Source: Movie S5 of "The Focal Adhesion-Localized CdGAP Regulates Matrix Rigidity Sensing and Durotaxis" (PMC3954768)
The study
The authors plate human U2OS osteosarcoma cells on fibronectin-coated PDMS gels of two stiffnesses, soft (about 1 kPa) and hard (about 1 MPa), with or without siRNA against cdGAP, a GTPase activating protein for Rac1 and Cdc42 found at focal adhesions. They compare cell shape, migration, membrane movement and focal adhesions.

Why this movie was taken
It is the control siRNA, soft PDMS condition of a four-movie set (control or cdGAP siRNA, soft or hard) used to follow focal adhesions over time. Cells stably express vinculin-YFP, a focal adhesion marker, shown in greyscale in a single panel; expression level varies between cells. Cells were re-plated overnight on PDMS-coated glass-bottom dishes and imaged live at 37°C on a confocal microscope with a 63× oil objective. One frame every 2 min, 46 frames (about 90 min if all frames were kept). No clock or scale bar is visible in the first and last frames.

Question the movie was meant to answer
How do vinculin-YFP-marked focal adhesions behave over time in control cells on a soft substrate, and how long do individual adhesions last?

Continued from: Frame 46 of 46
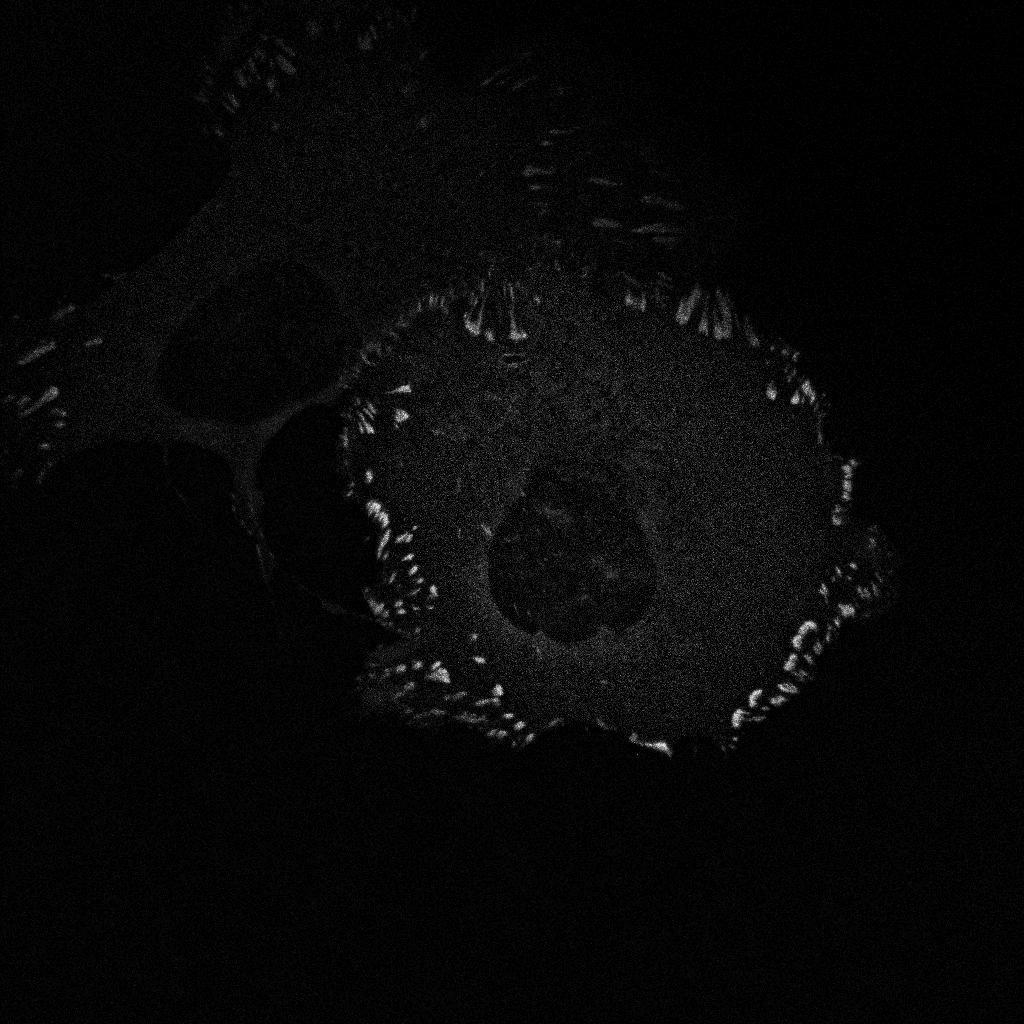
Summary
These U2OS cells hold the gel with a rim of adhesions that forms behind protrusions and is then pulled slowly inward. Actin, probably driven by Rac1, pushes out a nearly bare sheet, and vinculin-marked adhesions typically become visible beneath it 2–4 min later. The sheet then either withdraws or holds, and surviving adhesions brighten, lengthen and slide toward the cell centre, probably under myosin pull. Motion converges from several sides, so it is not stage drift: about 85% of adhesions followed for at least 16 min in the brighter cell, and over 90% in the dimmer one, moved inward. Adhesions stay mostly peripheral because the edge draws back with them.

From 0 to 20 min both cells spread, the brighter one gaining about a third in area and building a second row of adhesions outside the first. By 24 min younger patches were replacing older ones, and a bare lamellipodium burst from its lower margin. From about 26 to 66 min it moved short-lived protrusions around its rim without travelling far, while plaques at its lower flanks, free flank and upper corner slid inward. From 68 to 90 min it made new sheets, several of which gained patches, and fans of inward-pointing streaks matured on its upper lobe.

The dimmer cell polarized. It advanced upward on new adhesions, kept its far-end anchor, and from about 48 min drew its lower region into a thin tail.

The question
The movie answers for these two cells. Most adhesions are brief and a few are very long-lived. Among those seen in at least two frames, roughly half were lost within 10 min, about a fifth remained after 20 min, about a tenth after 30 min and 2–3% after an hour. These are lower bounds, because adhesions that split, merge or dim are counted as lost and the movie cuts off others. Individual cases span the range: an edge-parallel streak present at the start was nearly gone by 18 min, a ring-like cluster lasted about 14 min, the long upper-corner streak lasted about an hour (frames 13–46), and several free-flank plaques lasted over 70 min (from frames 7–10 to 44–46). Over about an hour the longest-lived plaques slid up to roughly a third of a nucleus length. In other work induced sliding ended in disassembly within about 10 min [PMC11217342]; here sliding and survival go together.

Measured the same way, the companion control cell on hard gel kept a similar fraction beyond 30 min, whereas the cdGAP siRNA fields on soft and hard gel kept about 1% or less. This suggests faster turnover without cdGAP, but it is one field per condition, with differing brightness and cell movement, so it is not proof.

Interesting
1. The brighter cell's nucleus changes from a tilted oval (frame 1) to an indented form (frame 13), a two-lobed one (frames 24–30), then a rounder one with a scalloped lower border (frame 46). Shifting actomyosin forces may deform or rotate it. The outline change is clear, but its cause is a guess, and focus could contribute. Test with a nuclear marker, z-stacks and myosin or LINC-complex inhibition.

2. The dimmer cell's far-end anchor lasts 90 min although its plaques keep sliding inward while new ones form toward the tip, and concave, nearly adhesion-free edges develop beside it (frames 35 and 46). An adhesive site may outlive its individual adhesions and bear arc tension. I am moderately confident, though the tip reaches the edge of the field. Test by photobleaching vinculin, traction microscopy and laser-cutting the arcs.

3. Adhesions on the brighter cell's free flank, many of them old plaques that slid inward until the edge met them, line up shortly before a lamellipodium bursts past them (frames 35–39). Local tension release might trigger protrusion, but this is one episode, so confidence is low. Test with actin imaging, a Rac1 biosensor and local myosin inhibition.

4. Long-lived plaques move together, which either slipping adhesions or a gel dragged inward could produce. The gel control would settle it: beads in the gel should move with the plaques if the gel yields, and stay still if the adhesions slide.

